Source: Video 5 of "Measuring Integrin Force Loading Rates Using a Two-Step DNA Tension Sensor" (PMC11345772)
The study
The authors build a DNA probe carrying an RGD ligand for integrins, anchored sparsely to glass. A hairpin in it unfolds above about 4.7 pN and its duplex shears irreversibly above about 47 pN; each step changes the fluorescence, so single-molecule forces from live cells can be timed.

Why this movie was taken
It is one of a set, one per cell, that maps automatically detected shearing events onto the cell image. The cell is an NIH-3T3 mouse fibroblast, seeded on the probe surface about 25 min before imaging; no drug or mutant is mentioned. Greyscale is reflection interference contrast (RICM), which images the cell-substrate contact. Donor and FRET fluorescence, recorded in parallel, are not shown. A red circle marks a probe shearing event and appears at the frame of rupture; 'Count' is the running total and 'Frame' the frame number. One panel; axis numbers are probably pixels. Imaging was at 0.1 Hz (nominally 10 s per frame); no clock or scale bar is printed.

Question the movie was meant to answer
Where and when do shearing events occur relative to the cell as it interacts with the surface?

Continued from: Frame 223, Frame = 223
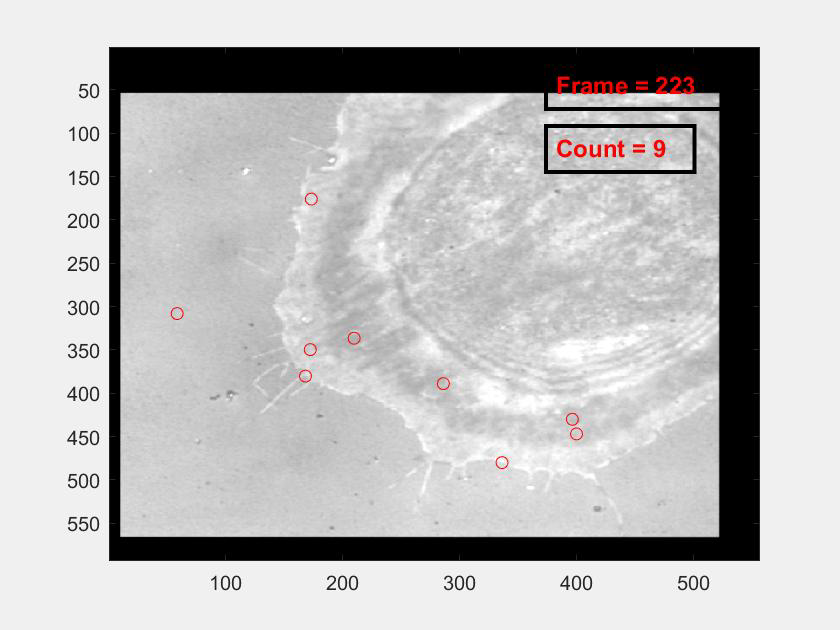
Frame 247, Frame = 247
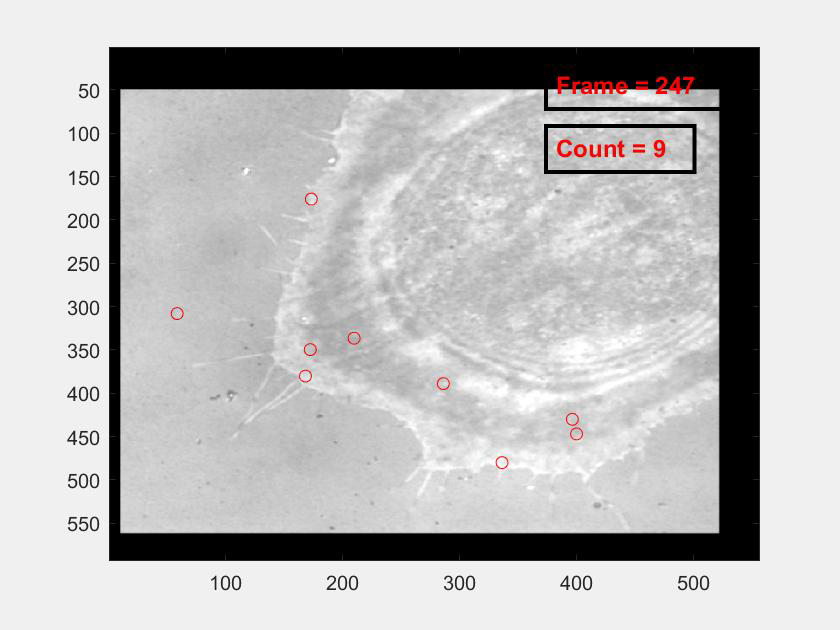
The fibroblast keeps extending its left corner, where the sheet fills outward around the bases of several filopodia and makes the corner broader and more angular. The processes there lengthen and straighten, and short new ones line the margin above. Actin bundles are probably probing ahead while branched actin advances the sheet behind them. The lower front roughly holds relative to glass debris. A process at its inner corner lengthens and then shortens within about a nominal minute, the back-and-forth expected of a dynamic filopodium.

The oblique streaks in the left lamella fade into smoother close contact, so they were probably transient membrane or actin features rather than steadily maturing adhesions, though softer contrast may contribute. The lower outer process bends and shifts at its base while its tip stays near the same place on the glass, which still fits an anchored retraction fibre, although the tip lies too close to the image border to be sure.

No probe shears over about four nominal minutes. Fresh protrusion again proceeds without detected rupture, perhaps because new adhesions load integrins below about 47 pN, or because few intact, engaged probes are sampled.

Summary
The fibroblast spreads by actin polymerisation at its margin. Integrins bind RGD probes and probably carry load from retrograde actin flow and myosin. A mark shows only that one probe sheared; weaker or unprobed pulling goes unseen. Filopodia lengthened and lobes grew along them (frames 1–59), then widened and filled gaps to form a lamella around the cell body (59–105). Parts then withdrew into tensed arcs between anchored points (106–123). The left lobe collapsed into a fan of probable retraction fibres while the dark contact band and the body border moved inward (123–154). The bay edge between the lobes barely moved, so the outline smoothed mainly through loss of the lobe, with a further withdrawal at the left corner by 192. That corner re-extended to frame 247, about 41 nominal minutes. Ruptures came singly or in close succession: one at frame 27, five by 103, eight by 146 and a ninth at 177, then none.

Glass debris stays registered throughout, including at 106 and 123, except for a brief misalignment at frame 160. One dark lower spot moves with the image border and is probably dust in the optics; a bright spot by the lower front is debris present from the start.

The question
The movie answers partly. Eight ruptures lie in the lamella or at the cell edge where they occurred, between frames 27 and 146. None lies beneath the central body. Most interior sites lie behind the front, in dark or mixed-contact membrane. The ninth, on apparently bare glass (177), cannot be assigned to cell force. Ruptures occurred during protrusion and also while the left lobe was withdrawing (134–146); none registered during the withdrawal at 106–123 or after 177. Nine events, part of one cell, and no map of intact probes cannot establish a spatial preference or a link to edge movement.

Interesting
All nine marks lie outside, or at the edge of, the footprint in frame 1. Force may concentrate on newly covered glass, or earlier adhesion may have sheared probes beneath the body. The position is fairly clear, the cause unknown. In another cell of the set (#4), one early rupture does lie beneath the footprint. Mapping intact donor signal from first contact would separate these.

The eight cell-associated ruptures end at frame 146, although the cell stays active for about 100 more frames. Force per integrin may fall as the cell settles, or photobleaching and probe loss may hide events. In cell #4, three of four ruptures come at frames 232–321, at or just outside its margin, so late silence is not universal. Confidence is low, because I chose the interval afterwards. Bleaching controls, fresh fields imaged late, and counting of hairpin opening would test it.

Sheets advance along pre-existing processes (frames 28–59, and the left corner at 247). Filopodial adhesions may guide the lamella; in other fibroblasts, filopodial β3-integrin adhesions elongate when overrun by the lamellipodium and mature only where it cycles between protrusion and retraction (PMC4167701). The sequence here is moderately convincing, causation is not. Labelled actin and paxillin could be followed while fascin or Arp2/3 is inhibited, or individual filopodia are cut by laser.

